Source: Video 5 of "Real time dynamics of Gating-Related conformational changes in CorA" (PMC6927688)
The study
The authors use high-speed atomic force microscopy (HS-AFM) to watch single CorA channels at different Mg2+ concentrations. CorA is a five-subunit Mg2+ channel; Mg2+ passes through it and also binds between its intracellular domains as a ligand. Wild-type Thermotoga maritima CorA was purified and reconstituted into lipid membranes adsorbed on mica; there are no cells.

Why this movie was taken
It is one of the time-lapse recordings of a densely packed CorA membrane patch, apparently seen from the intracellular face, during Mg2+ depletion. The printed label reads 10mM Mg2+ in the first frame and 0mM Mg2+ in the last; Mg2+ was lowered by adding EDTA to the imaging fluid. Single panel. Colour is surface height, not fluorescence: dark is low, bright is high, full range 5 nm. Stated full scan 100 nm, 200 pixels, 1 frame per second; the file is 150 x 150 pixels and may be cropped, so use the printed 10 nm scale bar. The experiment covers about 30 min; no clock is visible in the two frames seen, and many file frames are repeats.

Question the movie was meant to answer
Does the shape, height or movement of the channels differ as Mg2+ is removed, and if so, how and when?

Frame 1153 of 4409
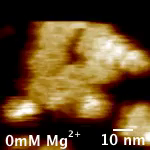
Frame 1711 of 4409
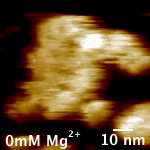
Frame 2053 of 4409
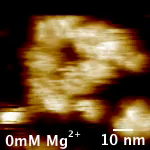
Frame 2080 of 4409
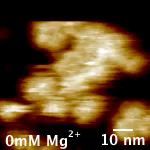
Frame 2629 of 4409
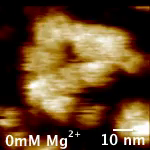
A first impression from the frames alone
The patch acts like a two-position switch that moves one channel-sized hole between edge and centre. Scans fall repeatedly into two arrangements. Either the left edge is filled and a channel-sized central vacancy can appear (881, 1153, 1258, 1761, 2053, 2138, 2515, 2641, 3018, 3396, 3853, 4276), or a deep left bay is open and the centre is filled (1006, 1509, 2012, 2080, 2767, 3521, 4024, 4402). The same sites are reused across the whole recording and at both 2 and 0 mM, so the patch keeps a memory of its layout while its members move. The inference is vacancy hopping in a confined two-dimensional protein cluster, with two favoured packings. It is seen at 2 mM, so it does not report gating. Scanning drag could bias the hops along the fast axis, because the bay-to-centre move is roughly parallel to the scan lines.

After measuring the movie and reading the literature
One roughly channel-sized hole shifts among three sites
In one small, tightly packed raft of magnesium channels, usually exactly one of three recurring places is empty (322 of 408 scans without magnesium), as if one gap about the size of a channel were passed between them; the individual moves and their cause were not seen.

Two tests that would settle the cause, rotating the scan and changing the force, are not in the data, and no single hop could be followed at ~3 s sampling. What follows is a pattern of occupancy in one raft of CorA pentamers.

The first reader's pattern is real but has one position too few. I scored bay and centre height in 552 distinct scans. Both sites are bimodal and anticorrelated at 2 mM and in every 0 mM block. From frame 330 they are empty together in 4 of 506 scans where 49.5 are expected. They are not a simple switch: both are full in 160 of 408 scans at 0 mM. In those scans a lower-right site tends to be empty. Exactly one of the three sites is empty in 322 of 408 scans at 0 mM (181 expected) and 55 of 65 at 2 mM (29.5 expected), and all three never are. Averages sorted by the empty site show a round channel present at one place and missing at another.

The best reading is one vacancy, about channel-sized, exchanged among three sites. Some measurements pull against it. In 86 of 408 scans none or two sites are empty. Centre and lower exclude each other only weakly (19 against 35.0). Adding the unsettled early 2 mM frames lowers the fit to 73 of 98. Area is equal among states when pooled, yet differs by about 4%, nearly one channel, in two groups and in opposite directions. A within-scan test found no coupling. The lower site was picked from the same data. Exchange with an outside pool therefore stays possible as a minor part.

Sliding of a neighbour is inferred, and the route through the centre is a weak trend. Sites recur, but hops show no bias to return, so 'memory' means only reuse. Tip drive is open: coupling is slightly stronger along the scan line, while one displacement is mostly across it. No Mg2+ dependence can be claimed from 38 scans at 10 mM.

It did not repeat: 0 of 7 segments in videos 4, 7 and 8 kept a coupled pair, although voids are visible in video 4 and Figure 3b.

The source paper shows the bay open and filled in Figure 3b but, in the passages read, does not describe it. Defect filling in DNA-origami lattices, exchange at aquaporin array edges and colloid vacancies make this a new case of a known kind.

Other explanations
1. Strict two-position switch (first reader), about 5%: bay and centre are both full in 160/408 scans at 0 mM and 34/98 at 2 mM, often with the lower site empty.

2. Tip-driven exchange, about 35% as main cause (separate question from whether the hole moves). For: fast-axis streaks; coupling slightly more negative along x at 25 px (-0.052 against +0.008; minima -0.51 against -0.36). Authors estimate ~1.5 kBT tip energy. Against: one displacement is mainly along the slow axis; one bay-open run lasted ~71 s. Neither excludes it.

3. Exchange with an outside pool (leaving and rejoining), about 8%. For: 56 scans with no and 30 with two of three sites empty, and ~4% area differences with opposite sign in two groups. Against: 322/408 exactly-one scans.

4. Conformational change in place, about 3%. Against: the bay falls to near background, while the paper's height change is ~1.5 nm, and a second site fills.

5. Drift, flattening or brightness artefact, about 2%. Registration moved a few px; exclusion is far beyond shift nulls.

6. Mg2+ effect: cannot be judged. There are 38 scans at 10 mM (none with centre or lower empty), the patch is still settling until about frame 500, and there is one patch.

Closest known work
Nearest opened: PMC4560778 (passages): HS-AFM of DNA-origami lattices on lipid bilayers; one monomer leaves the edge and jumps into a point defect, and defects form and heal. Same: a unit filling a lattice hole under HS-AFM. Differs: DNA, no recurrent hole among fixed sites in the passages read.

PMC9712761 (passages): AqpZ arrays; single molecules leave and join array edges, with dwell times. Differs: exchange with a diffusing pool. It cites Yamamoto et al. 2008 on point-defect diffusion in streptavidin crystals by HS-AFM; by title the closest of all, not opened.

PMC12412613 (passages): FocA/GlpF cluster rearrangements; no vacancy in the passages read.

PMC9799019 (passages): vacancy hopping with back-return in 2D colloidal crystals. Differs: particles, and we see no return bias.

PMC6927688 (source): same movie, not reported.

Left as new: only the case, a recurring three-site hole in one CorA raft.

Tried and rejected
Row-by-row hop test within 15 mixed scans: no coupling (median r 0.04, 47% negative). Blind emptiness-pair test: weak, found bay-centre in only 2 of 5 main blocks. Split-half test elsewhere: 0 of 7 segments. My first draft said 8 segments and that all five main blocks recovered the pair; both are corrected here. Back-return memory: not supported. Route through the centre: weak, p=0.027 pooled, p=0.12 at 0 mM alone. Area conservation: holds pooled, not within every group. Mg2+ dependence: not testable. Scan rotation and force series: not available. The lower site was chosen after seeing the correlation map, in the same data, so its counts are not an independent test, though it holds in each 0 mM block. Literature searches (22-24, 27, 28, 35, 36) found no CorA vacancy report.

